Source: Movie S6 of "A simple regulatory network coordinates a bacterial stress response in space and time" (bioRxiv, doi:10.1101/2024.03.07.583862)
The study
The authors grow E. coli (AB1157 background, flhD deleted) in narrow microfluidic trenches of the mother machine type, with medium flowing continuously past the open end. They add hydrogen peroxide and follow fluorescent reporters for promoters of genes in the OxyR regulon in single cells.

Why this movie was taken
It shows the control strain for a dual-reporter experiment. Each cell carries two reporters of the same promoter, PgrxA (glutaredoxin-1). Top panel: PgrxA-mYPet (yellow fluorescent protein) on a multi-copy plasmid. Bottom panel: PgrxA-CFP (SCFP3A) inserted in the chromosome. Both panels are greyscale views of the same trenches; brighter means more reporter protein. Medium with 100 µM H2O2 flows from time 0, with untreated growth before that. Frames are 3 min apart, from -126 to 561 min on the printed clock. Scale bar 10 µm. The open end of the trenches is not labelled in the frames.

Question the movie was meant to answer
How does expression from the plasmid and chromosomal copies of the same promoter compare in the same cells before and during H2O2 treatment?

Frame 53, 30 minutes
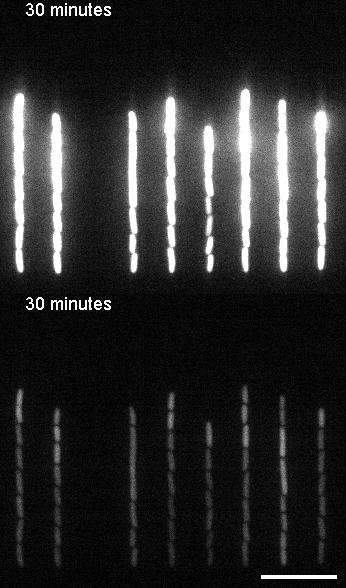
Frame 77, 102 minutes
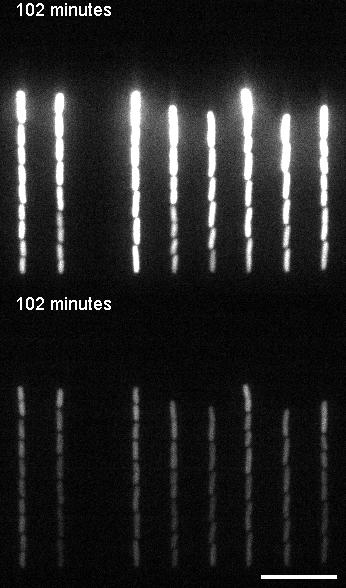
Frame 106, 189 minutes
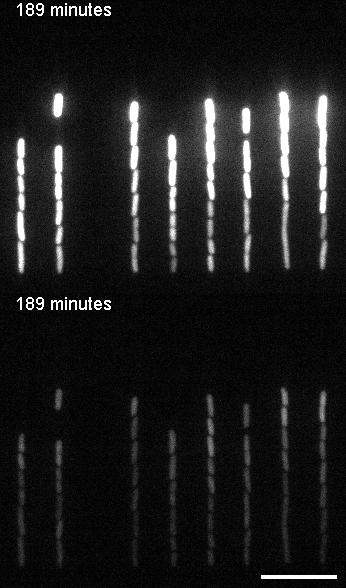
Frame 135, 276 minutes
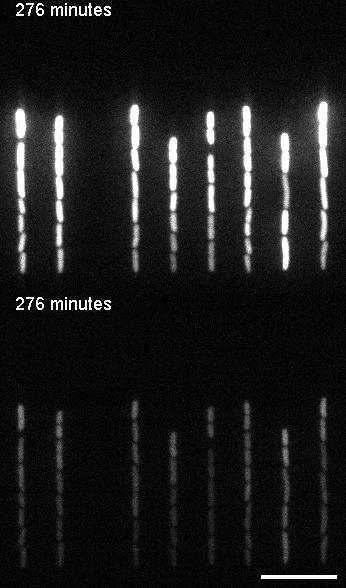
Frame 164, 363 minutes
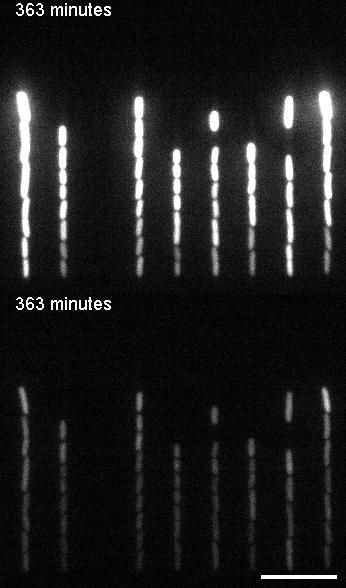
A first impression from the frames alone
A closed-end lineage delays division, slows, then nearly stalls, and both PgrxA copies reactivate only at the end. Seen: the innermost cell grows to about 9 µm without a clear septum by 189 min, with low mYPet and low CFP. Inner cells then double only about every 90 min (222-249 min). Growth nearly stops after over 9 µm of outer cells leave (249-252 min), while other files keep doubling in 45-55 min. Only then does mYPet of the two innermost cells reach the ceiling and CFP nearly double. Inference: slowing came before the shielding loss, so losing scavenging neighbours cannot have started it. A weakly responding cell may build up damage first and become vulnerable, with OxyR reactivated late. Slow dilution would also raise both reporters. This is one lineage.

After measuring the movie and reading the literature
One arrested cell, then its neighbours lose shielding
In one trench of bacteria under constant peroxide, one cell near the closed end stopped growing; after a large block of outer cells washed out, the two growing cells behind it slowed moderately and made more of a stress reporter, which fits the published rule that neighbours shield each other, although similar losses often had no such effect.

What could not be tested comes first: there is no viability, SOS or peroxide reading, and the sequence as a whole occurs in one file of eight. A general link between shield loss and induction came out weak in this movie and absent in S5.

In a mother-machine trench, cells nearest the mouth destroy peroxide and shield those behind. The first reader saw, in file 7, a very long dim innermost cell, slow doubling, a near-stall after outer cells left, and late brightening of both PgrxA copies, and proposed that a weak responder gathers damage and later fails.

The episode is real, but its parts belong to different cells. The '9 µm cell' is probably two sisters end to end. The mother did divide late, at 5.7 µm, as did one mother elsewhere. Her sister from the 192-min division grew from 2.95 to 4.6 µm, stopped by about 228 min, and stayed near 4.5 µm to 315 min. That single cell accounts for the slow advance before the loss; the two innermost cells were then doubling in 50 and 46 min, not 90.

Between 249 and 252 min the file lost 10.5 µm of cells, the largest loss in the movie. The two inner cells then slowed to 65 and 88 min, and their dilution-corrected CFP production rose 3.2-fold and 1.7-fold; the arrested cell made none. So the chromosomal promoter was truly more active in 2 of 2 growing cells. Plasmid mYPet had been climbing before the loss, and saturates soon after it.

The reader was right that a slowdown preceded the loss, but it concerned one cell. Low output did not predict slow growth in 104 windows.

Exposure after shield loss is the likeliest cause (about 60%), with clear counter-evidence. Of six losses to below 16 µm in S6 and S5, two gave a CFP rise of 1.5x or more. Three of four listed large CFP rises in S6 began without a large loss. S5 file 1 is the best parallel: 1.6x without slowing.

The same laboratory has published that mother PgrxA follows barrier-cell number and that inert cells give no shield, and that some cells arrest irreversibly under 100 µM peroxide. The source paper plots correlated fluctuations of the two reporters, but in what I read not this event.

What remains is one conjunction: a spontaneously arrested barrier cell in the file with the strongest re-induction. The 2023 paper could not quantify dying barrier cells. Yet the arrest alone left mother CFP flat until the loss, so I rate this unlikely. A test: in the authors' large data sets, compare mother PgrxA production at matched living and total barrier length.

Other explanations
1. First reader's: a weak PgrxA responder gathers damage and later stalls (about 10%). For: the arrested cell descends from the long dim mother and arrested before the loss; n = 1. Against: 11 windows in five other files with mother CFP at or below file 7's minimum had growth 60-90 min later of 0.0157/min, against 0.0154 in the rest; CFP versus later growth rho 0.17, p 0.08, YFP 0.09, p 0.36 (104 windows). This tests inner growth generally, not arrest, of which there was one case.
2. Spontaneous PgrxA fluctuation coinciding with the loss (about 20%). For: 3 of 4 listed large S6 rises have no large loss, and mYPet was already climbing. Against: this is the largest CFP rise in S6 and coincides with the largest loss.
3. Mechanical disturbance at 252-261 min, cells pulled off the closed end: may add to slowing (about 10%); not separable here.
4. Pure dilution (about 3%): rejected for CFP by corrected production; untestable for mYPet after 261 min.
5. Inherited DNA damage or SOS passed to one sister: about 25% as cause of the arrest, compatible with the main account; untested, no SOS reporter.
6. Chip-wide disturbance: other files kept 0.011-0.0155/min at 252-276; file 4 (0.011) was also somewhat slow.

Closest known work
Nearest: PMC10935545 (opened; Cell Rep 2023, same laboratory). Mother PgrxA-CFP fluctuations follow barrier-cell number with a 4.5 min lag; barrier length and shape predict the response; delta-oxyR and fixed inert cells give no protection. Same: shield loss, then PgrxA rise. Differs: statistics over many cells, or planted non-protecting cells; it states it could not quantify how death of barrier cells affects the gradient.
PMC9827559 (opened; EMBO Rep 2022): under 100 µM H2O2 some cells irreversibly stop elongating, filament or lyse, marked in the adaptation lag. Same: growth arrest within the cell cycle. Differs: here one arrest near 225 min, after adaptation, with a sister that grows on.
PMC6698664 (abstract only): bulk arrest and recovery.
Left as new: only the single conjunction of an arrested wild-type barrier cell with a strong re-induction behind it.

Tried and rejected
Repeated frames: smallest frame-to-frame difference 3.9 grey levels, none. Saturation: outer cells' mYPet, and inner cells' after about 261 min; CFP used instead. Panel offset: correlation estimates varied (280-290 px); closed ends of files 1-6 imply about 293 px, which was used; edge fits of files 7-8 were spoiled by the scale bar. Septa were missed or false in single frames, so rates are fits over many frames; S5 segmentation was not checked by eye. S5 file 10 CFP background is invalid at the image edge and was left out of event and track analyses. Low output as predictor of slow growth: not found. Short column gives induction as a general rule: weak in S6, absent in S5. The 6 losses in the 2-of-6 count were chosen for their size, not drawn blind, and the lists of large CFP rises hold only the top events by absolute rise. S2 and S3 (no PgrxA reporter) not examined; S1 and S4 viewed only: bright long cells in S1, stalled bright cells in S4 (delta-katG), not tracked.

